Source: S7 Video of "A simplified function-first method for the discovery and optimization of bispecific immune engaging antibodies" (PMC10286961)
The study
The authors build a plasmid in which either binding arm of a bispecific T-cell engager (BiTE: one arm binds a target-cell antigen, the other binds CD3 on T cells) can be exchanged. They make BiTEs in HEK293T cells and test the unpurified supernatant on co-cultures of T cells and target cells.

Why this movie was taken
It is one of a set pairing different BiTEs with different target lines. Here about 10 000 primary human T cells (expanded beforehand, unlabelled, seen only in phase contrast) were plated with 2000 Raji cells, a human B-cell lymphoma line (CD19-positive, EGFRvIII-negative) carrying a stable nuclear red fluorescent protein. Supernatant with the F269-OKT3 BiTE (EGFRvIII arm plus OKT3 anti-CD3 arm) was added. Single panel: phase contrast (grey) overlaid with red fluorescence, Incucyte, one image per hour; printed clock from 0 to 2 d 18 h. Field 0.94 x 0.64 mm; scale bar 400 µm.

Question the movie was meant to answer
With this BiTE present, how do the red target cells and the unlabelled T cells change in number, appearance and contact over time?

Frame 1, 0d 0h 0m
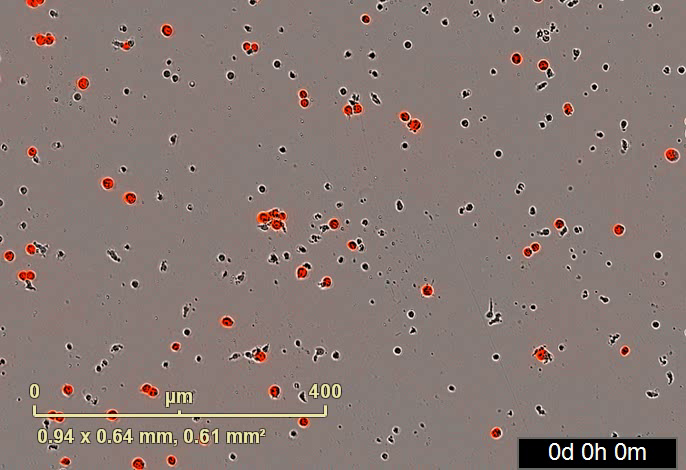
This co-culture tests whether a bispecific engager makes T cells kill only cells that display its antigen. A BiTE normally works as a bridge: its OKT3 arm holds CD3 on the T cell, its other arm holds the target, and the many bridges at the contact cluster CD3 enough to trigger signalling, perforin and granzyme release, cytokines and later T-cell division. Here the bridge should lack one anchor, because F269 recognises EGFRvIII and Raji cells do not carry it. The BiTE can still occupy CD3, but one-armed binding usually crosslinks it poorly, so this pairing works as a specificity control. Sustained Raji growth would fit that; loss of Raji nuclei would point to target-independent activation, alloreactivity or toxic supernatant.

At the start, roughly fifty Raji cells, marked by their nuclear red protein, are mostly round and intact, lying singly, in pairs that may be recent divisions, or in a few small clumps. The smaller unlabelled T cells outnumber them; some are round, others elongated or irregular, a shape that suggests crawling, as expanded T cells do. A few already touch Raji cells, but one frame cannot separate chance contact or ordinary adhesion from a synapse. The smallest specks are probably debris.

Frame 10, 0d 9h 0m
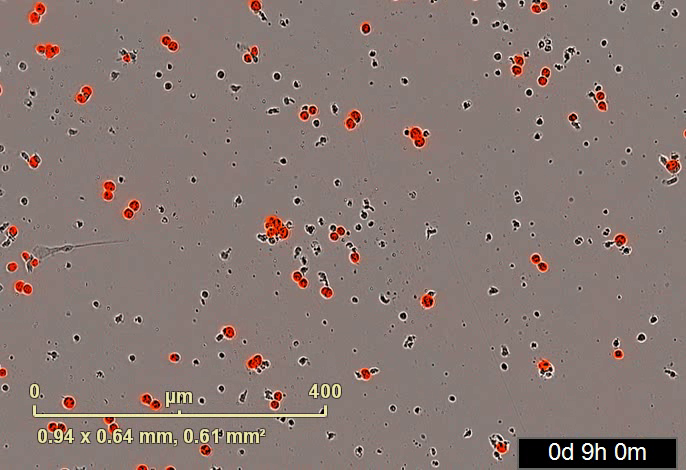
The Raji cells are cycling rather than being eliminated, as expected if F269 finds no EGFRvIII to anchor to. Many singles have become pairs of smaller daughters. Two neighbours left of the central clump swell, then both divide between 4 and 6 h, and the clump itself gains nuclei. Asynchronous divisions with little obvious loss of nuclei argue against acutely toxic supernatant.

T cells still crawl and touch targets, so contact alone is not killing. One Raji cell below the clump keeps T cells attached for hours, enlarges, and shows two nuclei by 8 h; another keeps an intact nucleus despite contact since about 2 h. These contacts probably reflect adhesion and scanning without enough CD3 clustering to release lethal granules, though slower killing remains possible.

A large, flat unlabelled cell with a long trailing process now lies among Raji cells near the left edge. It is neither a typical T cell nor Raji; a myeloid contaminant is one guess.

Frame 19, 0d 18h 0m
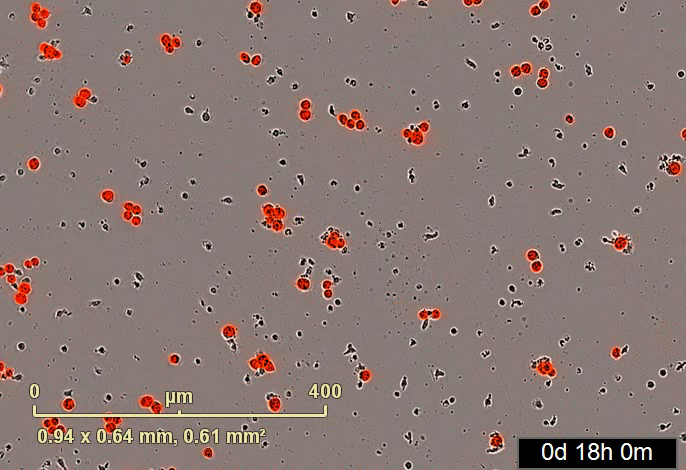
Raji cells are still completing cell cycles, so the mismatched BiTE is not halting growth. The pair left of the central clump stays as two enlarging cells until 16 h and shows four small daughters by 18 h, about 13 h after the previous division; elsewhere, pairs have become fours. Daughters stay together, so clones grow as loose clumps, probably through weak adhesion. Growth is uneven: one small single below the central clump has not divided, and cells moving at the field edges make exact counts unreliable.

T cells now crowd around several Raji cells and clumps, especially toward the right edge, yet most of these nuclei remain bright. One large, T-cell-contacted Raji right of centre divides by 12 h, showing that contact can be compatible with mitosis. A small, dim nucleus at upper left has been encircled by T cells since the start and is still present but undivided, and a lower-centre single touched by T cells since about 4 h also stays single. Local restraint by alloreactive T cells or arrest that came first could explain both. Widespread activation is not evident: T cells remain mostly small and dispersed, without large proliferating clusters.

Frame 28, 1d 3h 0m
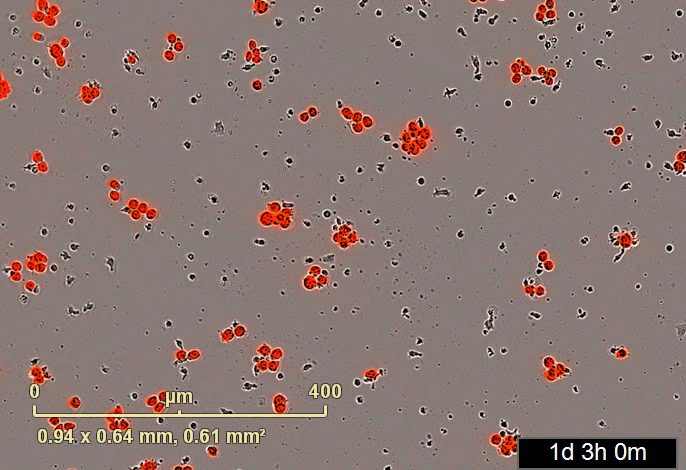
Raji cells continue through mitosis despite T-cell contact, further evidence that the unmatched BiTE is not producing an effective lytic bridge. Two singles, one left of the central clump and one below it with T cells attached, swell and show evenly bright signal at 20 h, probably because the nuclear reporter spreads through the cell after envelope breakdown; both are pairs at 21 h. The small single that had not divided gathers T cells and is a pair by 1d 1h. The left-hand foursome stays at four, as expected for daughters regrowing through interphase.

Contact does not predict loss. An upper-left pair becomes four by 20 h; one cell drifts off by 1d 0h and the other three keep bright nuclei around an attached T cell. A rosetted Raji near the right edge keeps its nucleus but does not divide, nor does the dim, encircled nucleus upper left, so T cells could still slow individual targets.

The clump right of centre gains many nuclei, through division and possibly merging. Free T cells become about a third more numerous between 18 h and about 1d 2h, then thin again by 1d 3h. T-cell division, arrival from outside the field or release from targets could explain this, and no large clusters form.

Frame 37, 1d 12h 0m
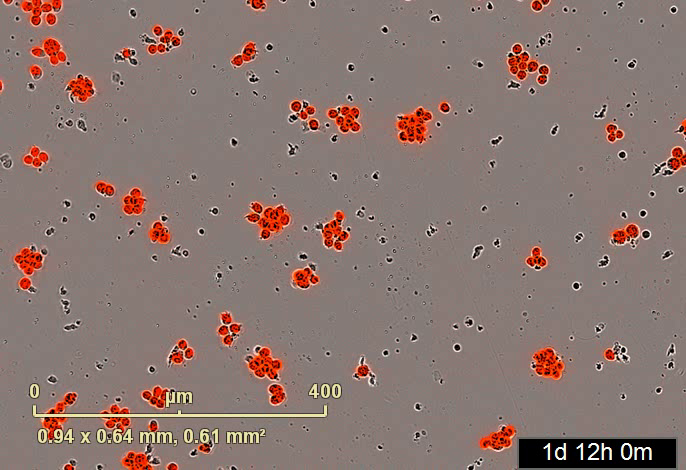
Raji cells keep proliferating, now through another round of division, so nine more hours with the mismatched BiTE and T cells impose no visible control. A pair near the left edge stays two through 1d 9h, then becomes four by 1d 12h, despite an attached T cell earlier.

The strongest case comes from the rosetted Raji near the right edge. It becomes a pair by about 1d 6h with T cells still attached, and both daughters keep intact nuclei and enlarge through 1d 12h, which corrects my suggestion that T cells were holding it back. Two small T-cell-contacted singles still do not divide, so a few cells may be arrested or locally restrained.

Clump growth is partly assembly: at lower right, a neighbouring pair moves in and joins by about 1d 8h, probably held by Raji adhesion molecules. Meanwhile free T cells fall by roughly a third, to below their starting number, and form no large clusters. The earlier rise was therefore not sustained expansion, which fits weak CD3 stimulation, though some T cells may be hidden against clumps or have died.

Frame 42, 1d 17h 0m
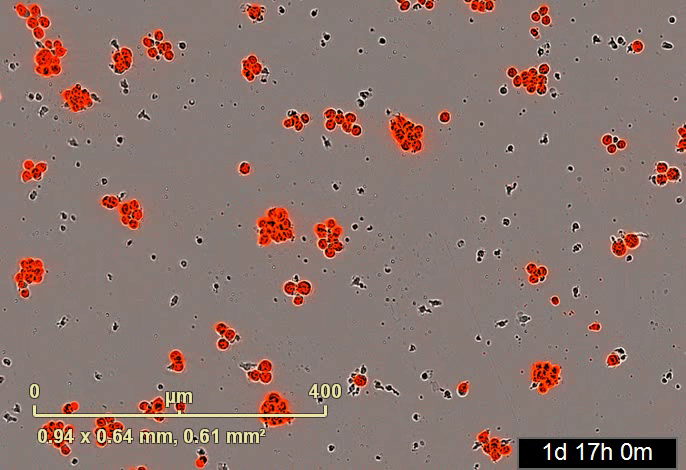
Raji cells keep growing under the mismatched BiTE, but this interval shows mainly loose clones exchanging cells and one probable death. The pair beneath the lower central clump stays two until about 1d 13h, then appears as roughly four by 15h. It links with the clump above at 16h, and by 17h the mass has separated into a compact cluster and a small T-cell-contacted group. Weak Raji adhesion plus drift of these suspension cells probably explains this, so clump size is a poor measure of division. Likewise, the sudden gain of nuclei around the dim, encircled cell upper left probably reflects a travelling group docking by 15h.

At lower right, a Raji cell has probably undergone apoptosis. An elongated, T-cell-like cell is anchored to the clump at 15h; at 16h a similar one reaches from the clump to small, dense, unequal reporter-positive bodies, and reporter-positive specks scatter around them, as apoptotic blebbing would produce. The bodies lie apart by 17h. Isolated, probably alloreactive killing is possible, but contact alone does not exclude spontaneous death. The two T-cell-contacted singles still keep undivided nuclei, and free T cells form no large activation clusters.

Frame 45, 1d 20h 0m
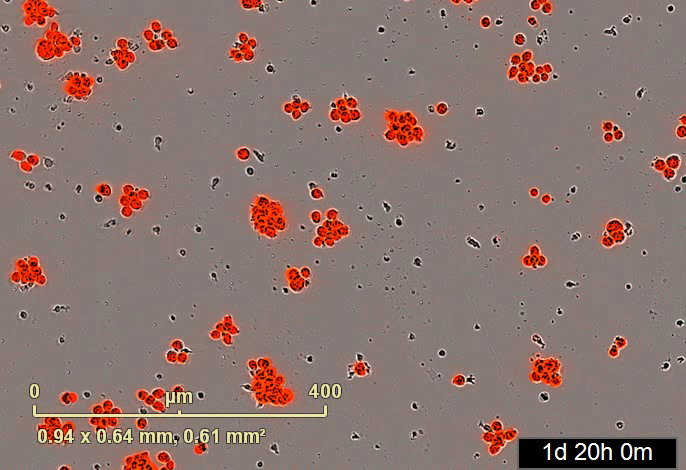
Raji cells keep completing mitosis, sometimes with T cells touching them, so the BiTE lacking its EGFRvIII anchor still provides no visible brake. The clearest case is one of the two T-cell-contacted singles, at lower right: it swells and glows evenly at 1d 18h, as expected when the reporter leaves the nucleus in mitosis, and is a pair at 19h with T cells still attached. Between the lower-left pair and the central clump, a trio becomes four by 19h and about five by 20h. Above the dividing single, the rosetted pair is joined or divides: one member looks enlarged at 19h and a third cell is present by 20h.

The small group beside the lower central clump regains contact by 18h and is absorbed by 20h, supporting reversible adhesion.

The two reporter-positive bodies drift together for three hours as small, smooth, evenly dense spheres, still among scattered reporter-positive specks. That fits remnants of one dying Raji carried by fluid better than cycling cells, which show textured nuclei. The lower-centre single still keeps its nucleus inside its T-cell ring, so it may be arrested rather than lysed. T cells remain dispersed, without obvious expansion.

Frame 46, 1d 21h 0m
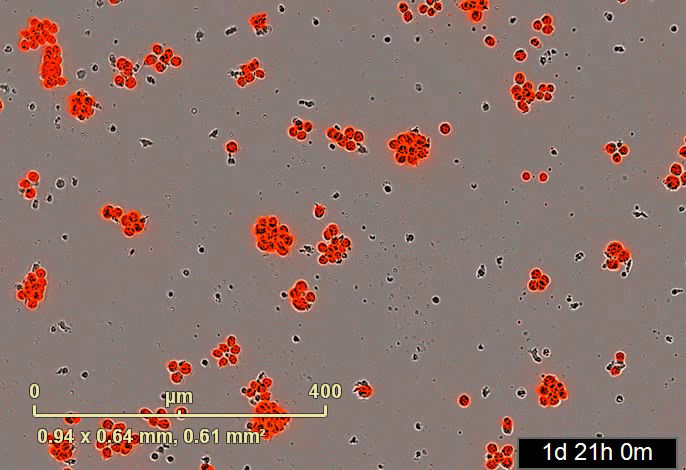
Raji clones mainly rearrange during this hour, with no new sign of BiTE-directed killing. The group I described as absorbed into the lower central clump opens out again as a loose cluster with T cells around it, so that joining was only temporary. At left, the T-cell-contacted Raji beside a five-cell group now shows two clear cells touching that group. Division is possible, but at 20h the two may simply have overlapped. The small cluster below the central clump also shows about one more cell, probably a recent daughter.

Contact with T cells remains reversible: a single Raji left of the lower-right clump loses its attached T cell and keeps an intact, bright nucleus, as expected for scanning that ends without a lethal hit. The lower-centre ringed single also retains its nucleus. The two small bodies drift slightly apart but stay smooth, dense and undivided, with reporter-positive specks nearby, which still favours apoptotic remnants over growing cells.

Most of the field shifts together, so clumps entering along the top are not new growth.

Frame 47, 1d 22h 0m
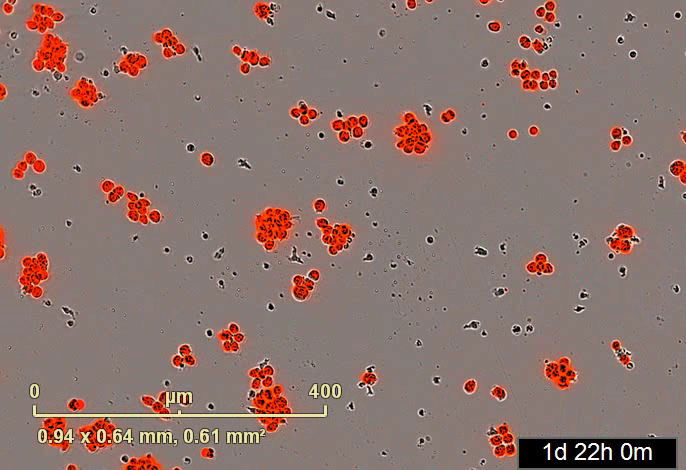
Raji cells keep their nuclei as T cells come and go, so these contacts still look like reversible scanning rather than commitment to killing. The isolated cell at left-centre separates from the T cell below it, and the single above the lower central clump also emerges with less T-cell contact. Both remain round and bright.

Near the left edge, a trio becomes a chain of four while nearby T cells separate from it, probably reflecting a division, though a hidden cell could have been uncovered. The adjacent five-plus-two group loosens into roughly seven plus three. Unpacking of overlapping cells may explain much of that gain, since several simultaneous divisions in one hour would be less likely.

At lower right, one member of a T-cell-contacted pair now looks small and irregular: possible injury, but T cells partly obscure it. The lower-centre ringed single keeps its nucleus. T cells still show no obvious expansion, fitting weak CD3 stimulation without an EGFRvIII anchor.

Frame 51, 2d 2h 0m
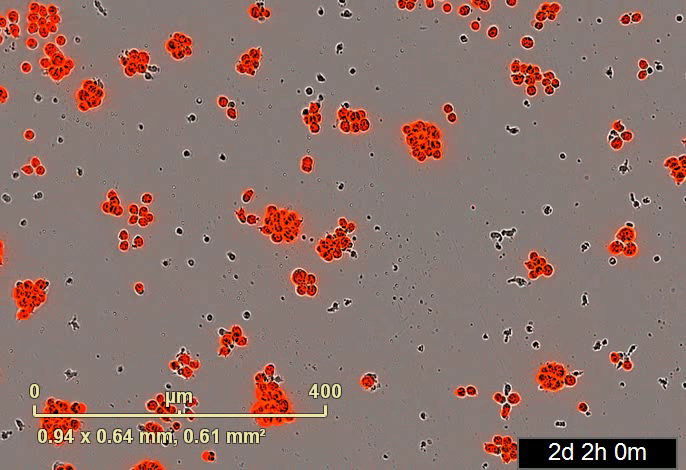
Raji cells are passing through a run of divisions, several soon after or during T-cell contact, so the mismatched BiTE still imposes no visible brake. The left-centre single that lost its T cell by 1d 22h is two cells by 2d 2h, with a T cell attached again. The single above the lower central clump is also probably two now. At lower right, one of two neighbouring singles is a pair by 2d 0h. The other stays single until then, meets a Raji that arrives with a T cell attached, and the two are three by 1h, probably through division; by 2h these three gather with T cells at their centre.

A lone cell below the left-hand groups enlarges and glows evenly at 2d 1h, as expected in mitosis, and a pair plus a third cell occupies that area an hour later.

The T-cell-contacted Raji I called possibly injured now appears as one of two bright, rounded cells, so T cells probably just obscured it. The lower-centre single keeps its nucleus undivided, with fewer T cells around it. T cells remain motile and dispersed, without visible expansion.

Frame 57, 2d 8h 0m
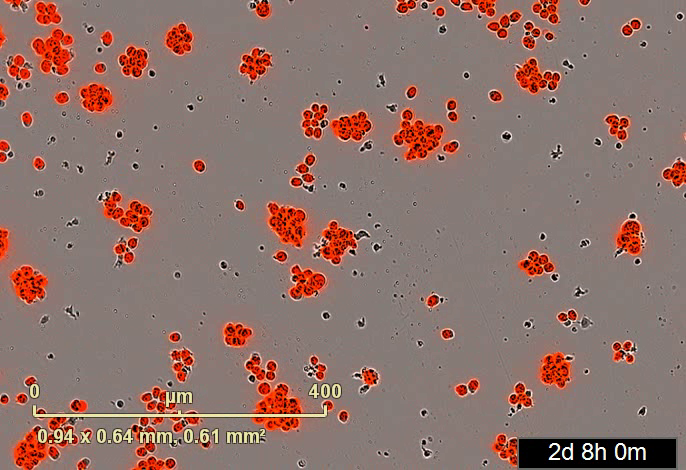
Raji cells continue to grow and rearrange with T cells among them, still without visible control by the mismatched BiTE. At lower right, two Raji cells touching T cells become a group of about four by 2d 8h; both probably divided, though docking is possible. A nearby pair stays two and enlarges slightly, as expected for daughters regrowing in interphase.

Much of the local change is reversible adhesion. The left-hand groups link into one mass by 7h, but three cells are separate again at 8h, with a T cell attached. New singles and pairs appear in open areas, so drifting suspension cells also contribute to local gains. The lower-left single vanishes by 3h without visible fragments, making displacement at least as likely as lysis.

The group above the lower central clump becomes more compact and sheds its T cells. The ringed lower-centre single still has its nucleus. Free T cells look no more numerous and form no large activation clusters, consistent with weak CD3 stimulation.

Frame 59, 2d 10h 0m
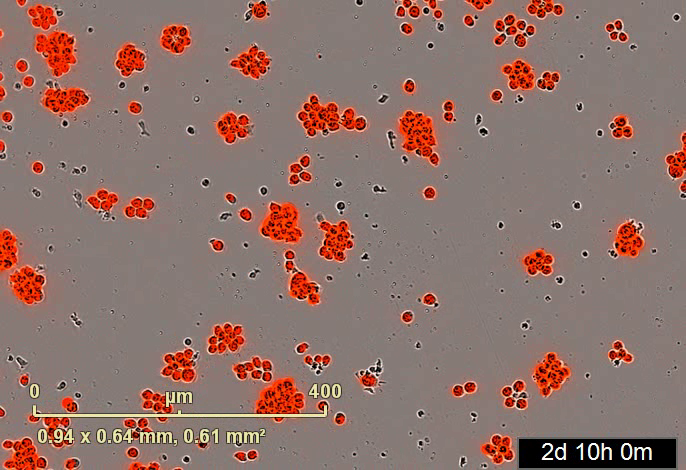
Raji cells keep cycling under the mismatched BiTE. The clearest case is at the far upper right, where a pair with no obvious attached T cells becomes about three by 2d 9h and four by 10h, as expected if sister cells divide slightly out of step.

Most other change is reversible adhesion. The left-hand mass breaks up by 9h, leaving a T-cell-contacted foursome, a pair and a single; by 10h a second foursome lies beside the first. The pair and single probably joined, with one division or arrival. A larger T-cell-associated group appears below them at 9h and is gone from there at 10h, leaving no field of fragments, so drift is likelier than lysis. The clump above centre joins its neighbouring group.

The T-cell-contacted single at lower centre only seems to double at 9h: a nearby single touches it, then separates. The ringed cell below it keeps reporter signal, but T cells hide its outline, so local injury remains possible. Free T cells show no obvious expansion.

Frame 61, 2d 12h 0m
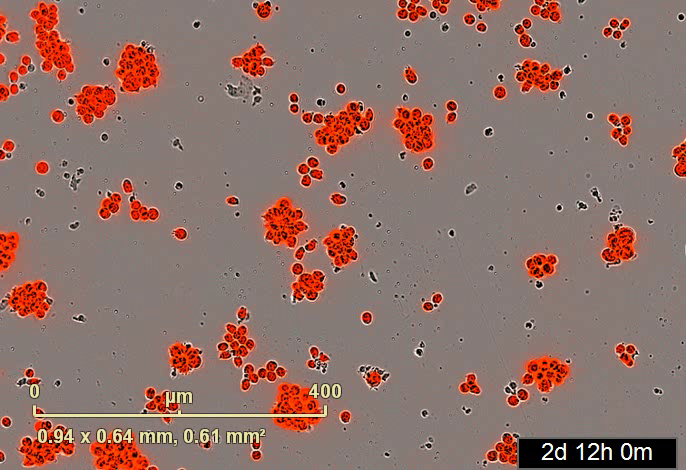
Raji cells are still completing mitosis under the unmatched BiTE. Below right of the central clumps, a single with no obvious T-cell ring enlarges and glows evenly at 2d 11h, as expected once the nuclear envelope opens, and a pair occupies its place at 12h. At lower right, a pair becomes three by 12h, probably through division, though docking is possible. Of the two left-hand foursomes, one briefly holds three with a single above, then four with that single still apart, so one division or arrival is likely.

Adhesion explains larger changes: the upper-right foursome joins its neighbouring clump, and two upper-left clumps probably merge. The T-cell-centred foursome at lower right appears to pass two Raji cells to the adjoining clump.

A flat, granular, reporter-negative body with T cells beside it appears below an upper-left clump. It could be another spread contaminant or a dead-cell remnant, and I cannot tell which. The ringed lower-centre Raji keeps its reporter signal, and free T cells still show no visible expansion.

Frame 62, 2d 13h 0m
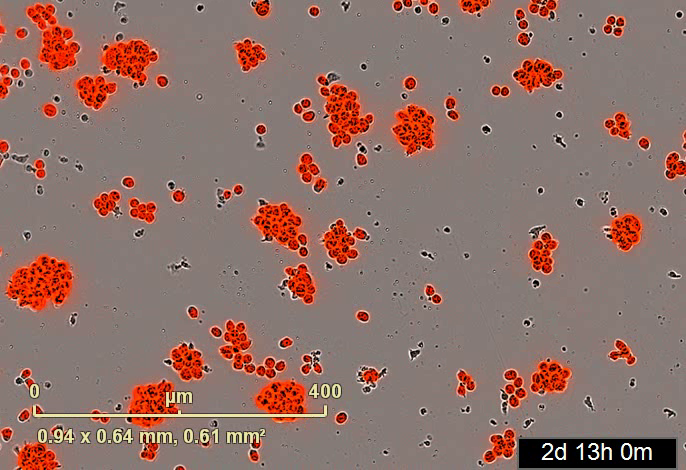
Raji cells are still dividing under the mismatched BiTE. Two enlarged, evenly bright singles, one beside the upper-right clump and one near the left edge, are each replaced by a close pair an hour later, as expected when reporter released at envelope breakdown is repackaged into two daughter nuclei. T cells lie near the left-hand one, and some remain close after the split. The two left-hand foursomes now hold roughly five and six cells, probably through division, although uncovered or docking cells could contribute.

Larger changes are assembly: at far left, two neighbouring clumps apparently join into one compact mass, too sudden a gain for growth. The lower-right T-cell-contacted pair becomes about five, more likely by exchange with the adjoining clump than by division.

The flat, granular body below the upper-left clump has gone, making a firmly spread cell less likely than a loose remnant. The ringed lower-centre Raji keeps its signal, and free T cells show no clear expansion.

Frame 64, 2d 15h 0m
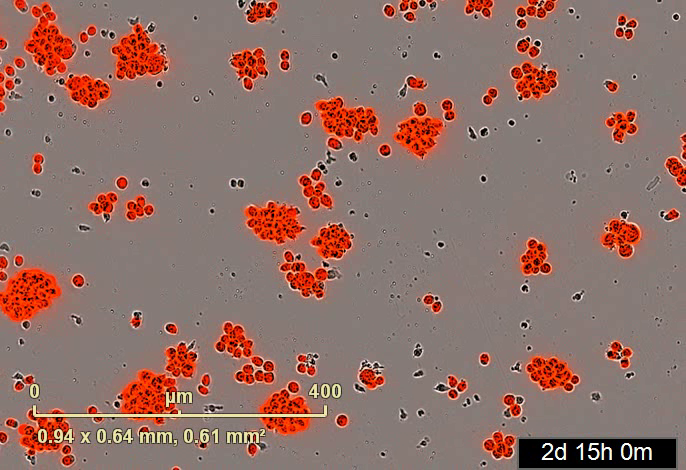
Raji cells remain in cycle, and T cells at their surface still do not visibly stop them. The clump just below the two central ones loosens, and a couple of its cells become large, round and evenly bright by 2d 15h, probably entering mitosis. Near the right edge, a T-cell-centred group that looked like three at 13h opens to show four intact nuclei at 14h and stays four; it held four earlier, so overlap at 13h explains this better than division.

Exchange remains common: the lower-right T-cell-contacted group touches its neighbouring clump at 14h, then separates with about three cells while that clump enlarges. The ringed lower-centre Raji now has a smaller second cell against it; this one touches at 14h as a nearby single leaves its position, so docking is likelier than division.

At left-centre, two Raji cells near T cells disappear by 15h, and a small, irregular reporter-positive body with an unlabelled cell appears farther down. Isolated killing is possible, but without visible fragmentation drift fits too. T cells show no clear expansion.

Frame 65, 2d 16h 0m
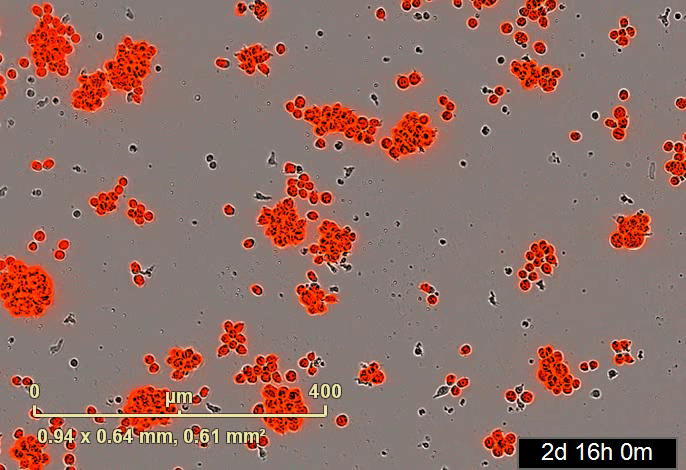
Raji cells are still dividing, and T-cell contact remains reversible under the mismatched BiTE. The enlarged, evenly bright single above the left-hand groups is replaced by two smaller cells chained to its neighbour, as expected when a mitotic cell's daughters dock. Right of the upper central clump, a Raji touched by an elongated T cell is now two bright cells with no T cell attached; division is likely, though a second cell could have drifted in.

The loosened clump beneath the central pair shrinks while bright singles appear nearby and cells gather under its neighbour, so weak adhesion, rather than lysis, probably explains its loss. Two upper-left clumps touch.

At left-centre, two intact Raji contacted by an irregular T cell now lie near where two vanished, and the small irregular body is gone, weakening my suggestion of killing there. The ringed lower-centre site now shows about four nuclei with fewer T cells, so this is no longer a stable, undivided target; docking and division both fit.

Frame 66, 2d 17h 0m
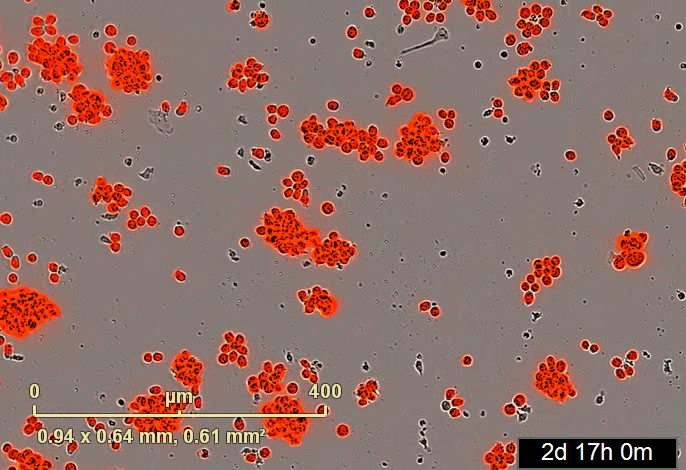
Raji clones mostly rearrange in this hour, keeping bright nuclei as T cells come and go, so the unmatched BiTE still produces no visible lethal commitment. Right of centre, a Raji pair sheds the T cell lodged beside it and stays two intact cells. At left, two pairs now have T cells attached; cells have shifted too far to tell which contacts are new.

Adhesion remains dynamic: the two central clumps connect, while the upper-left clumps that touched separate again. The eight-cell rosette near the lower left stays at eight, as expected in interphase. A bright pair above centre becomes a trio, by division or docking.

A long unlabelled cell with a trailing process appears near the top, resembling the early suspected myeloid contaminant, and a flat granular body lies again below the upper-left clumps, possibly a drifting remnant. The lower-centre group keeps its reporter despite surrounding T cells, and free T cells show no clear expansion.

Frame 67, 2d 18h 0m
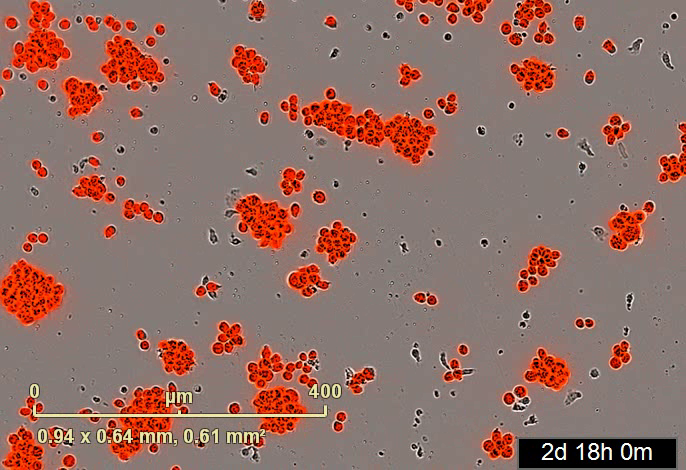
Raji cells finish the movie still cycling, so the EGFRvIII-directed BiTE has not produced visible T-cell control of these antigen-negative targets. Left of the upper central clump, a trio with one large member becomes four, most likely by division. In the small group above the central pair, one cell swells and glows evenly, probably entering mitosis, while an elongated neighbour detaches.

Adhesion keeps reshuffling clones: the two central clumps separate, and the upper chain joins its round neighbour. At lower centre, the T-cell-contacted group rearranges but keeps essentially the same amount of reporter, so there is no sign of killing there. The granular body below the upper-left clumps is gone, and a similar one lies beside the left central clump, favouring loose remnants.

Over 66 hours, roughly fifty Raji have become several hundred and the reporter-covered area has grown about fourteen-fold, while free T cells have dropped to roughly half their starting number and stay unclustered. This fits one-armed CD3 binding without an effective bridge; a related EGFRvIII/CD3 engager likewise neither killed EGFRvIII-negative cells nor activated T cells without EGFRvIII-positive ones (PMC5442391). Partial slowing of growth cannot be excluded without a no-BiTE comparison.

